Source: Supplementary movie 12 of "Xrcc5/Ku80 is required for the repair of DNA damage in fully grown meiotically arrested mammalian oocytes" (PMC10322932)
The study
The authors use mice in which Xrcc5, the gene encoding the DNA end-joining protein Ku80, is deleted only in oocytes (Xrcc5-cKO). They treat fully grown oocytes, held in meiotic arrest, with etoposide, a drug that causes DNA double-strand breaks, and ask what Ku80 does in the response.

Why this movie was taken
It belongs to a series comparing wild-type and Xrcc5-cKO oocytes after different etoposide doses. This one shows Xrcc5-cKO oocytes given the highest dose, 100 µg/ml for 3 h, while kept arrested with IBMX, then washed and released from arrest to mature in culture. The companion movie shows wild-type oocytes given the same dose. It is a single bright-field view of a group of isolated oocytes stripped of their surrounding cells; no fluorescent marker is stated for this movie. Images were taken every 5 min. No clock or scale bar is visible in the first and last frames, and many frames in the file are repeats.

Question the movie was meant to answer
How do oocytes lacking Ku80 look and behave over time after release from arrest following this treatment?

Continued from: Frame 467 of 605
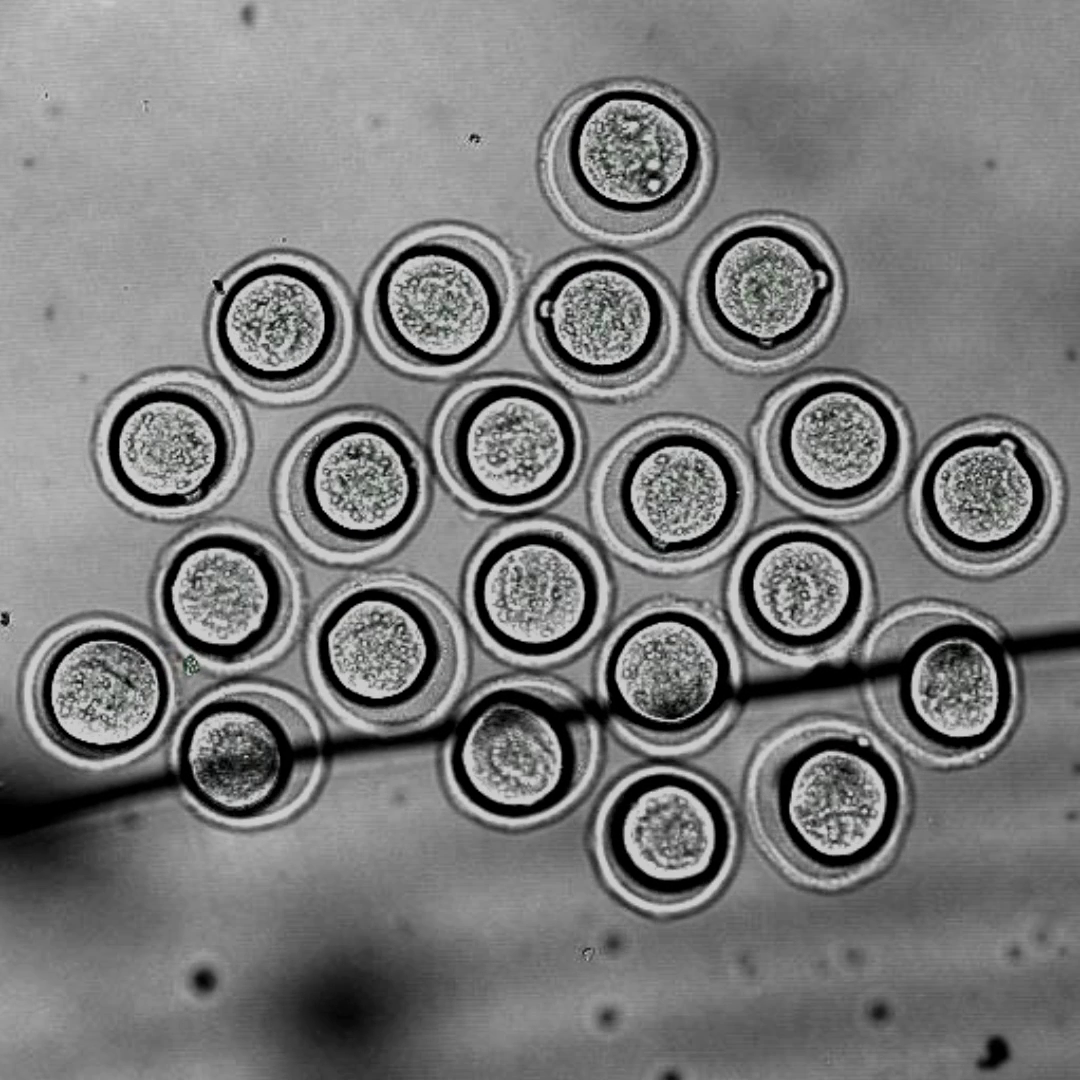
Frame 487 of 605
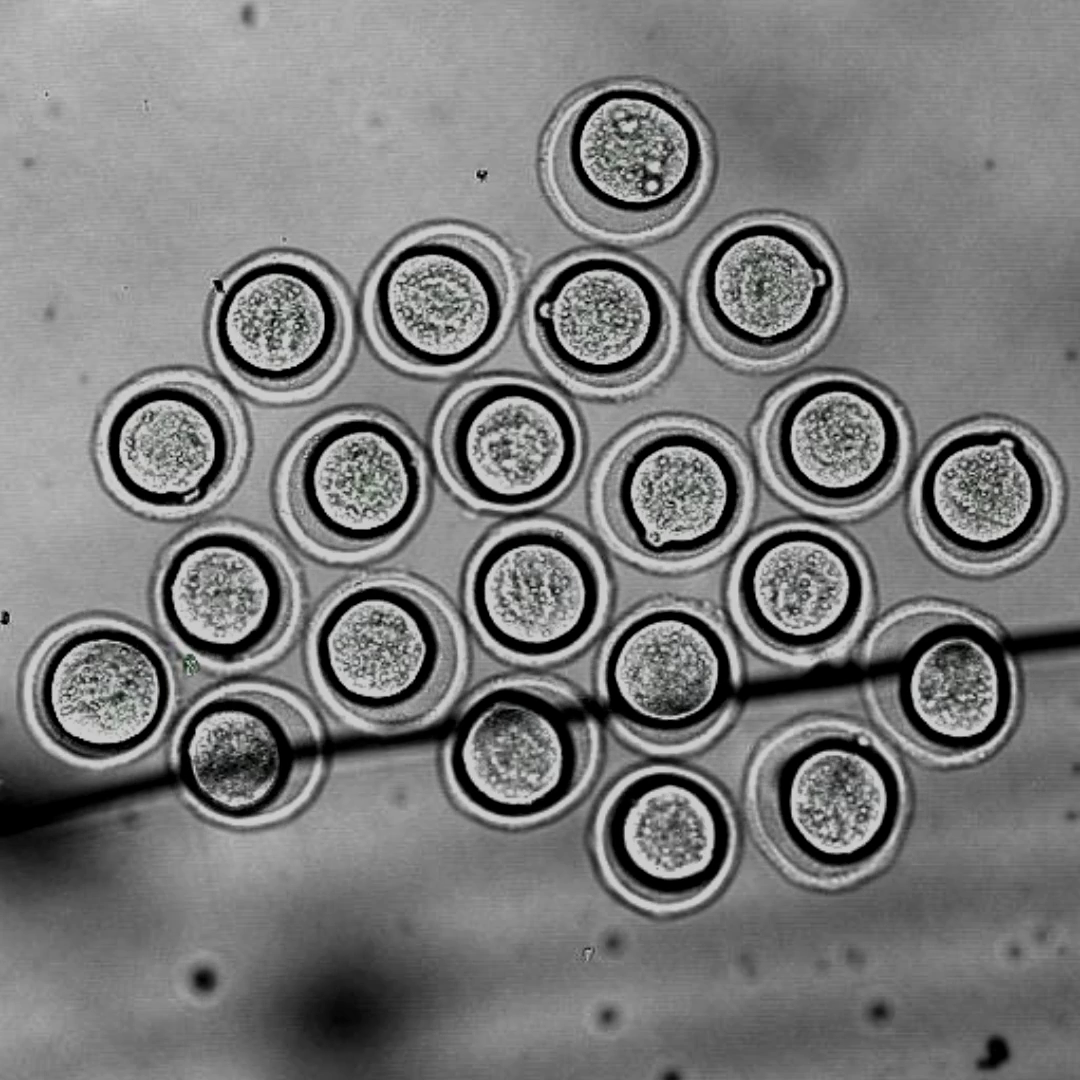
The oocytes are still trading cortical repair in one cell for new weakening in another, and none completes a division. The double-budded oocyte keeps its side bud, but its lower bud sinks almost flush around mid-interval. The mid-group oocyte changes in the opposite direction at about the same time, its basal point swelling into a small rounded bud. That bud forms at the site where a point had come and gone before, supporting a lasting weak patch in the cortex, where pressure probably lifts membrane off thin actin. Repeated frames hide how fast either change was.

Inside the oocyte beside the lowest one, a curved line of granules breaks up into a more even texture in the second half. Organelles may have rearranged, though a focus shift could do the same. The right-half oocyte shows no clear movement of its central granules toward the cortex, and the uppermost keeps its vacuoles. With no normal-sized polar body the oocytes remain in meiosis I; calling it arrest would need a firmer time base, and spindle and chromosomes remain unseen.

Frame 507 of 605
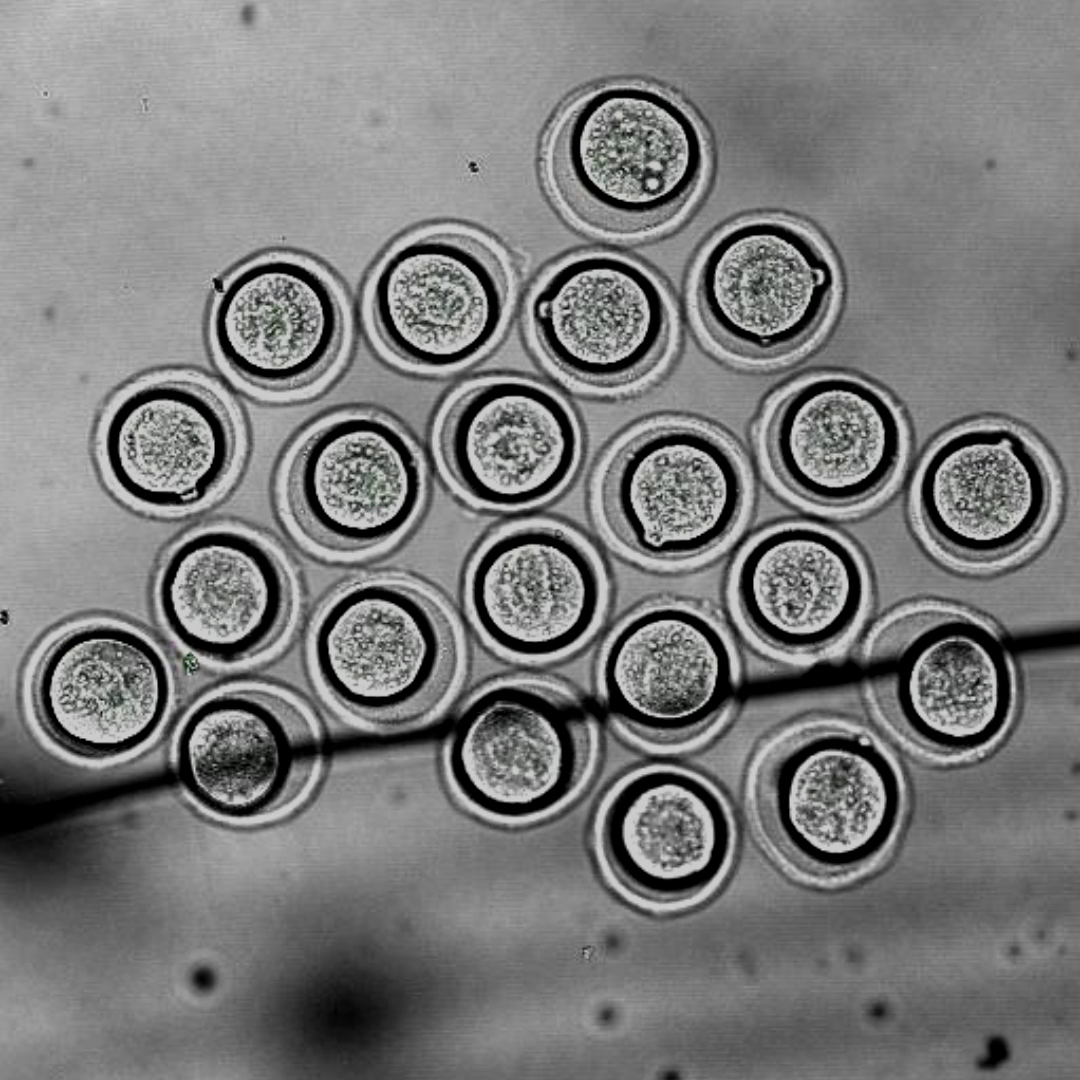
The oocytes remain alive enough to reshape their cortex, but none completes a division. The double-budded oocyte pushes its lower bud out again around mid-interval as a small nub, at the site where it had sunk almost flush, while its side bud persists. In the mid-group oocyte, the basal bud stays and the cell body tapers into it, so cytoplasm is probably being pressed through a wider gap in the actin cortex. Two cells thus show protrusions returning or enlarging at old sites, which supports lasting weak patches rather than blebs opening at random.

Granules in the right-half oocyte part around a short central slit again, and those beside the lowest cell regroup into a darker patch toward its upper side. Organelle movement or a focus shift could explain either. The uppermost oocyte keeps two clear vacuoles. No normal-sized polar body forms. If the images are about 15 min apart, as the pace of nuclear breakdown suggests, some untreated oocytes would have divided by now and arrest becomes likely; at the nominal 5 min, none would.

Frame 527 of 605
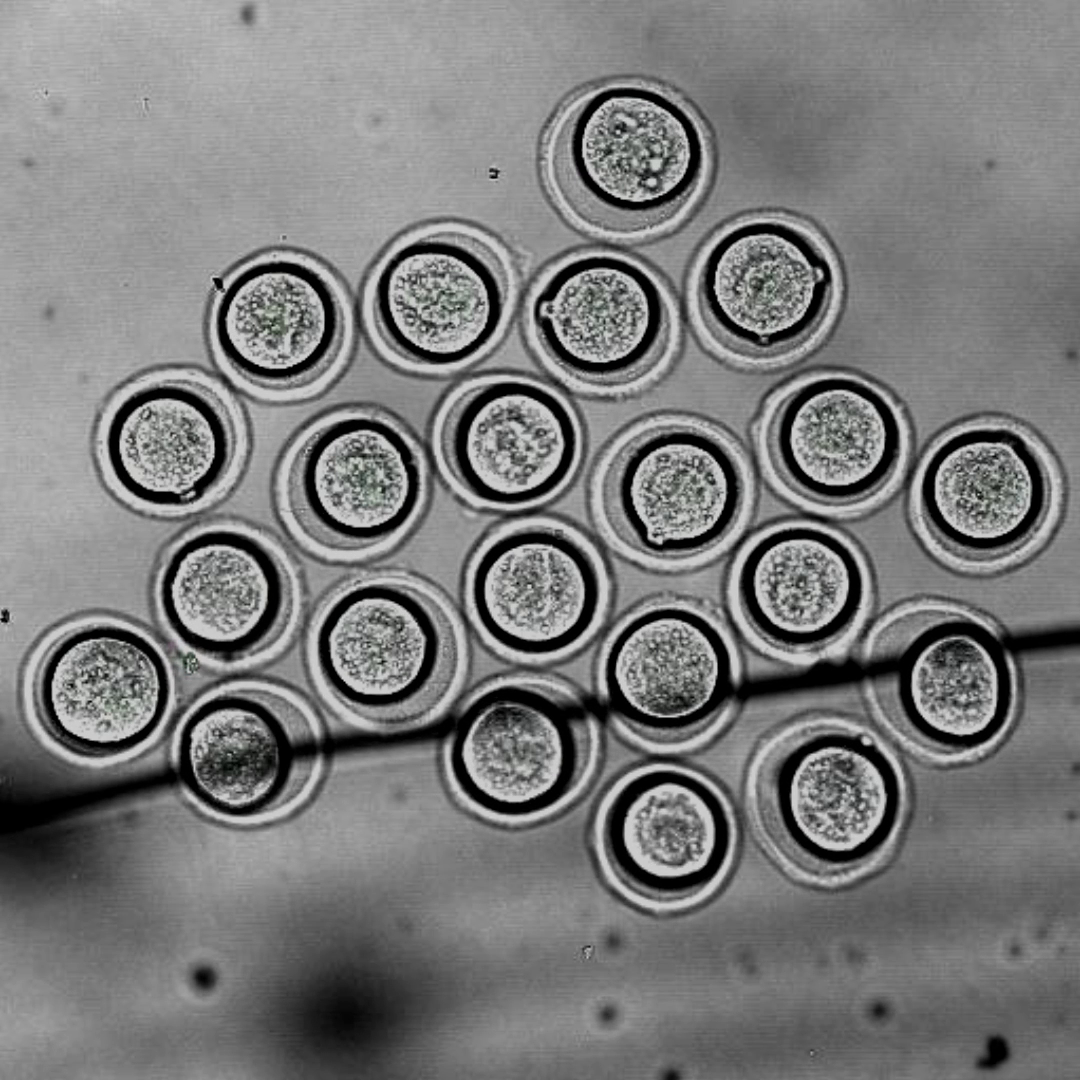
The oocytes hold the same undivided state, with cortical repair slightly ahead of new budding. The far-right oocyte draws its apical bud down to a low point, and the mid-group oocyte rounds out the taper leading into its basal bud, leaving only a small nub. Actin re-forming under the membrane, with myosin pulling on it, would explain both. That nub marks the same weak patch as before, and the double-budded oocyte keeps both buds, so repair remains incomplete.

The uppermost oocyte's clear vacuoles become less distinct in the second half, but they have faded and returned before, so this is not evidence of recovery. In the right-half oocyte, the granules close into a more compact central ring, with no shift toward the cortex.

No cell lyses and no normal-sized polar body forms. The oocytes are living and still in meiosis I, but bright-field cannot show whether anaphase is blocked or merely late.

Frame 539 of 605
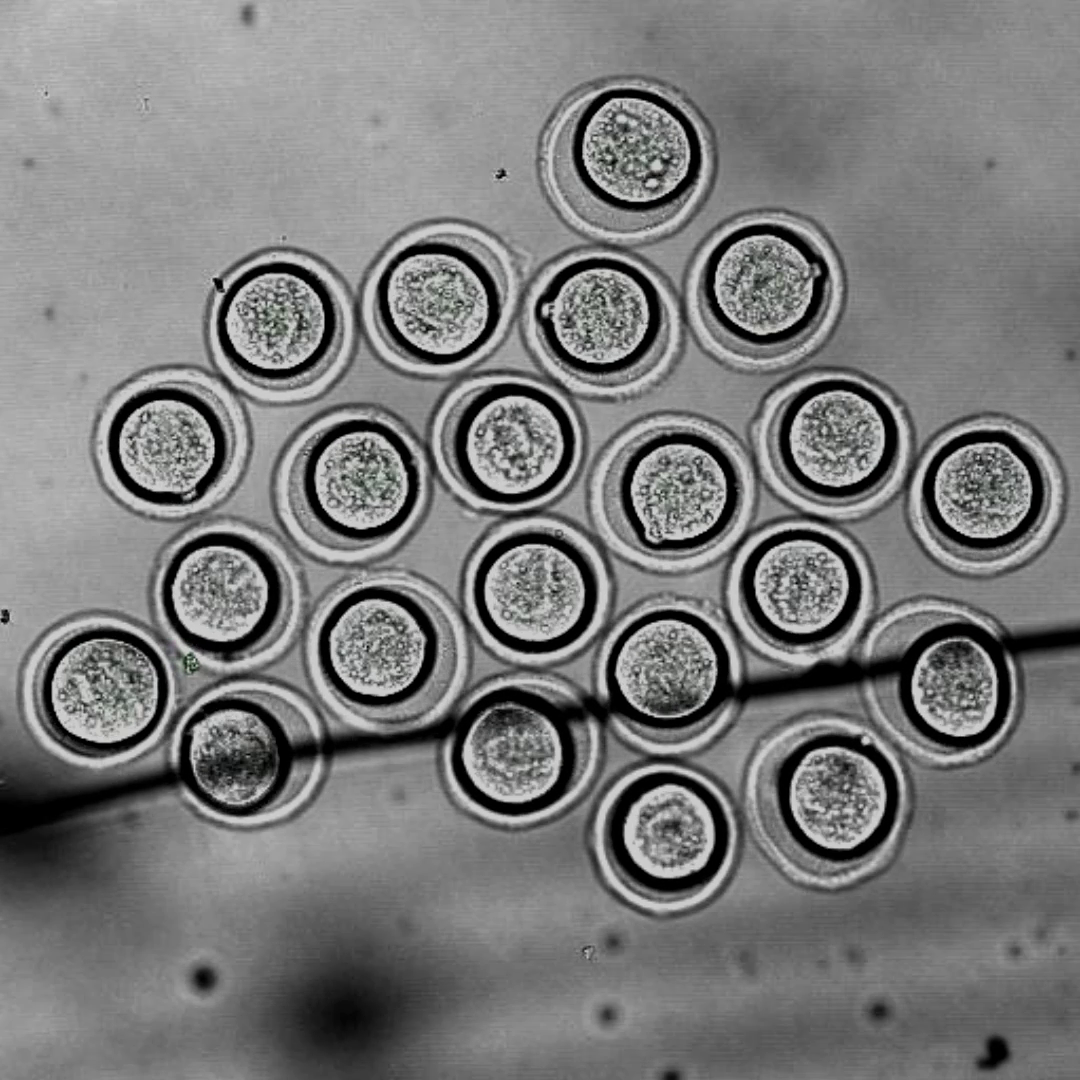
The oocytes continue to repair their cortex without dividing. The double-budded oocyte holds its lower bud through most of the interval, then draws it flush at the last step, while its side bud persists. The far-right oocyte also ends with its low apical point smoothed away. Myosin pulling on newly re-formed actin probably explains both, but the lower bud has sunk and returned before, so its loss may again be temporary. The mid-group oocyte keeps its basal bud, so that weak patch remains unrepaired.

In the lowest oocyte, granules appear as a clearer ring around a darker centre at the end. Organelles may be gathering around a central spindle, though a focus shift could give the same picture. The uppermost oocyte's clear vacuoles are distinct again, confirming that their recent fading was not recovery.

No cell lyses and no normal-sized polar body forms, so these are living oocytes still in meiosis I, with arrest plausible but dependent on how much time has really passed.

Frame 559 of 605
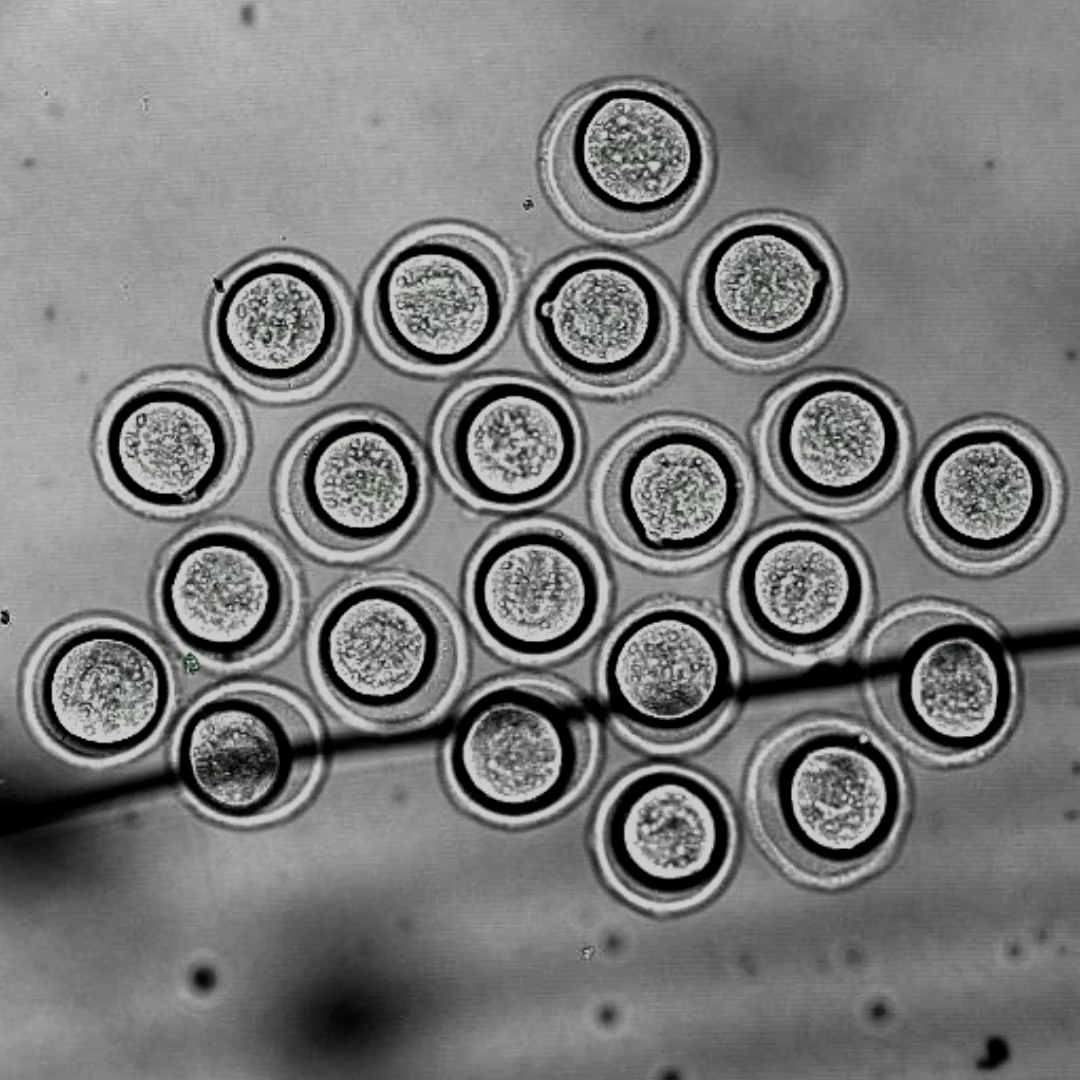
The oocytes keep repairing weak cortex without dividing. The double-budded oocyte's lower bud stays flush, so that repair has held for now, and its long-lived side bud shrinks from a rounded bud to a low point. Neighbouring cells differ: the upper-row oocyte next to it keeps its small rounded side bud unchanged, while the mid-group oocyte's basal bud flattens but still marks the same spot. The far-right oocyte's apical point faintly returns, so its smoothing was temporary. Local loss and rebuilding of actin, with myosin tension, probably explains this turnover.

Inside the lowest oocyte, the granule ring becomes patchier in the second half, weakening my suggestion of stable organelle gathering around a spindle. The right-half oocyte's slit becomes a compact central ring again, while a clear curved gap opens among its neighbour's granules beside the lowest cell at the last step. Organelle movement or focus could produce these changes. The uppermost oocyte's vacuoles fade again, which has not meant recovery before.

No lysis or normal-sized polar body appears, so the oocytes remain alive in meiosis I, arrested or delayed.

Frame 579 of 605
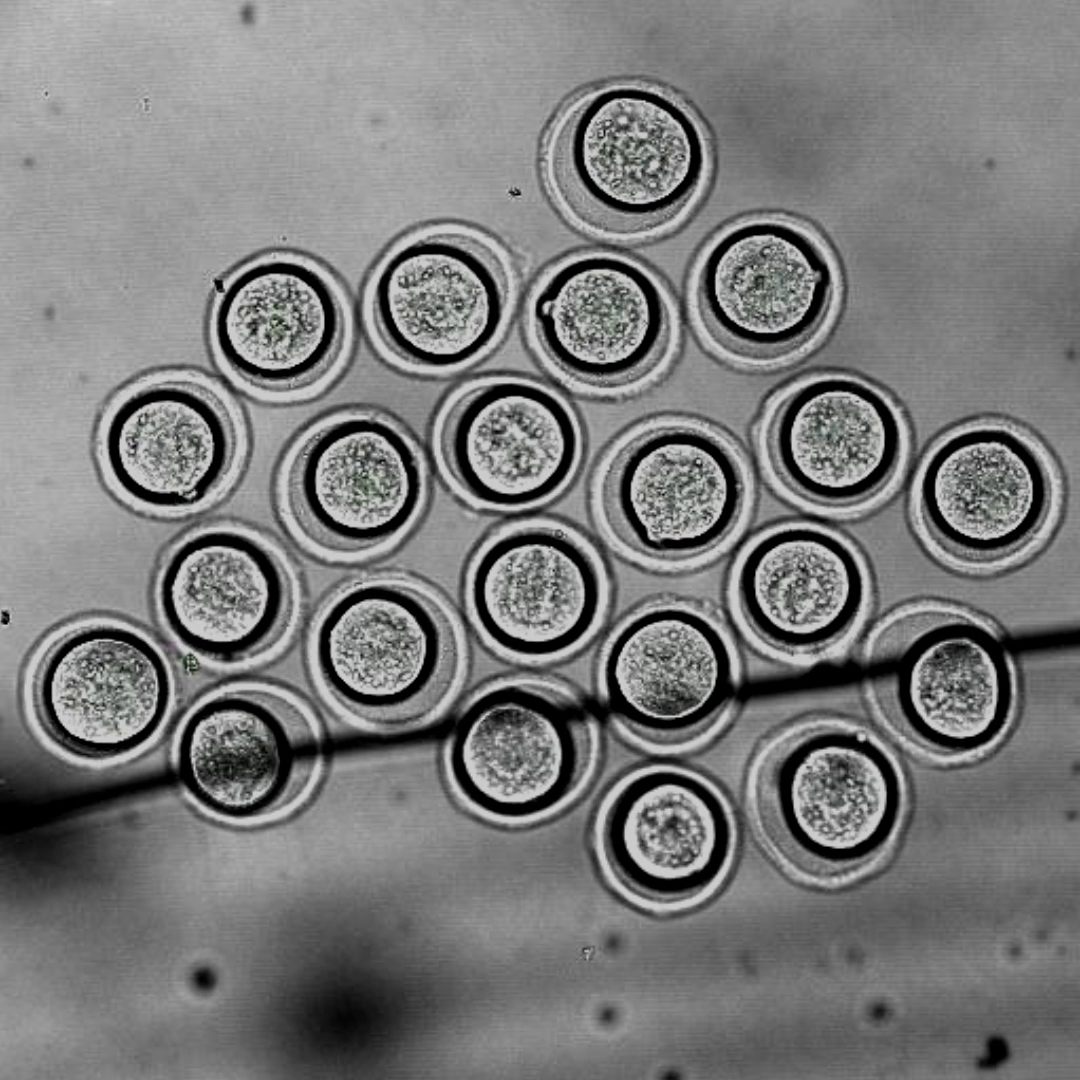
The oocytes still maintain their cortex without dividing, and little changes at their surfaces. The double-budded oocyte keeps only a low remnant of its side bud and shows no convincing return of the lower one, so that repair has lasted. The upper-row oocyte's small rounded side bud and the left-margin oocyte's bud persist, as expected if actin stays thin at those sites, while the mid-group oocyte's basal bud subsides into a blunt corner.

The clearer change is internal. An oocyte in the upper row loses the band of aligned granules across its middle around mid-interval and ends with a more even, clumped texture. In the lowest oocyte, granules again surround a darker centre, so the earlier patchiness did not mean lasting dispersal. Organelles may be moving around a central spindle, but a focus shift could produce either picture, and chromosomes remain unseen.

With no lysis and no normal-sized polar body, these are living oocytes still in meiosis I.

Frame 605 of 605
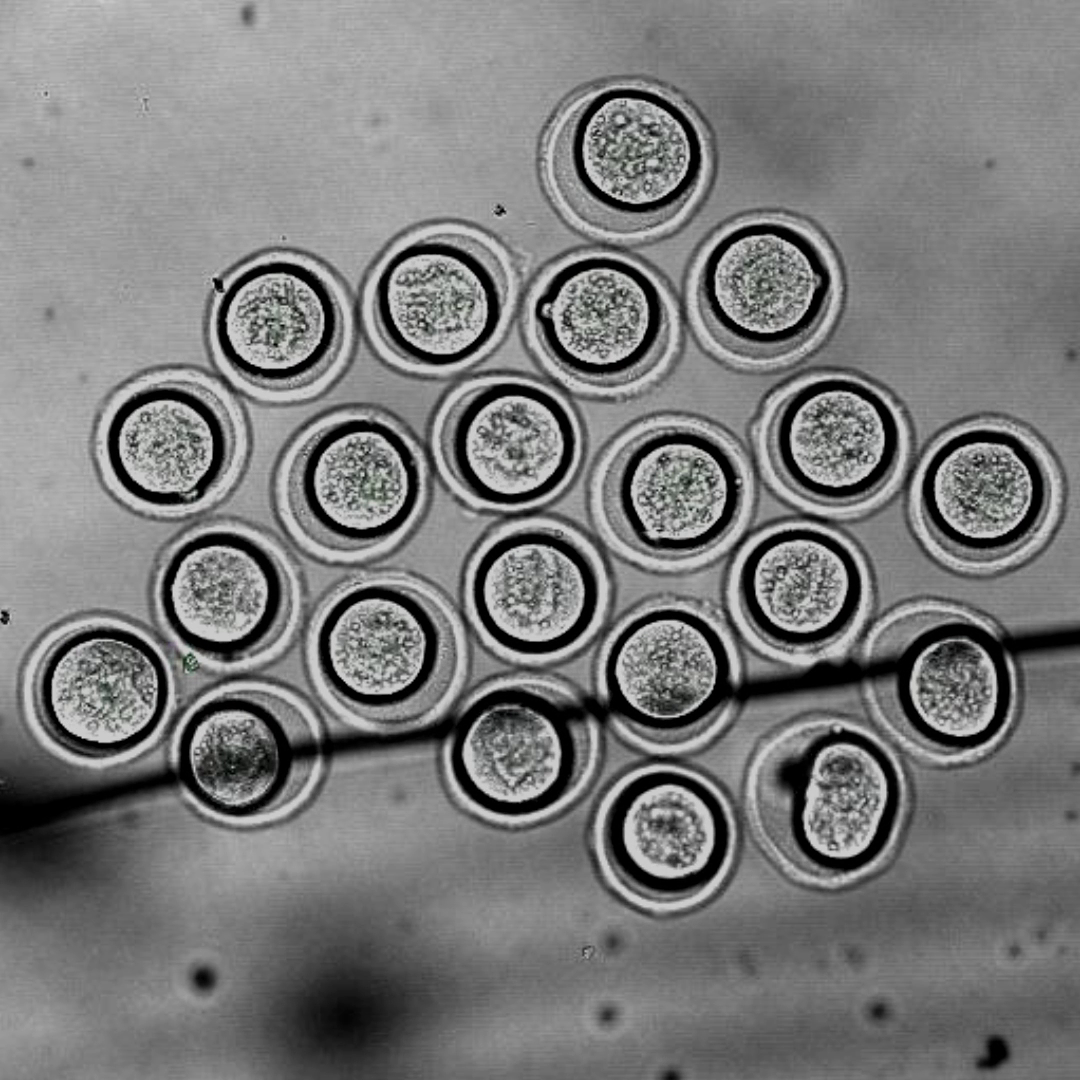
The formerly angular, teardrop-shaped oocyte beside the lowest one breaks the long stalemate by changing its whole shape. It stays rounded at first, then between the last two distinct images it elongates and caves in on one flank, setting off a smaller upper lobe, with a dark, out-of-focus mass beside the notch. The remaining frames repeat that single final image, so whether the form lasts is unknown. The contraction is far larger than the bud turnover elsewhere and falls on about the same flank that was deeply indented around frame 261, so renewed cortical failure is the likelier cause. A misplaced cleavage furrow after late or faulty anaphase remains possible, since the upper lobe contains a darker patch of granules like the one seen there before, but the lobes stay joined and no chromosomes are visible.

The other oocytes stay undivided. The upper-row and left-margin buds persist, the double-budded cell keeps only a faint remnant of one, and the mid-group basal bud is now a blunt corner. Every oocyte that could be scored re-entered meiosis, yet none has made a normal-sized polar body. Wild-type oocytes in the companion movie, given the same dose, make none either, so this failure does not require Ku80 loss.

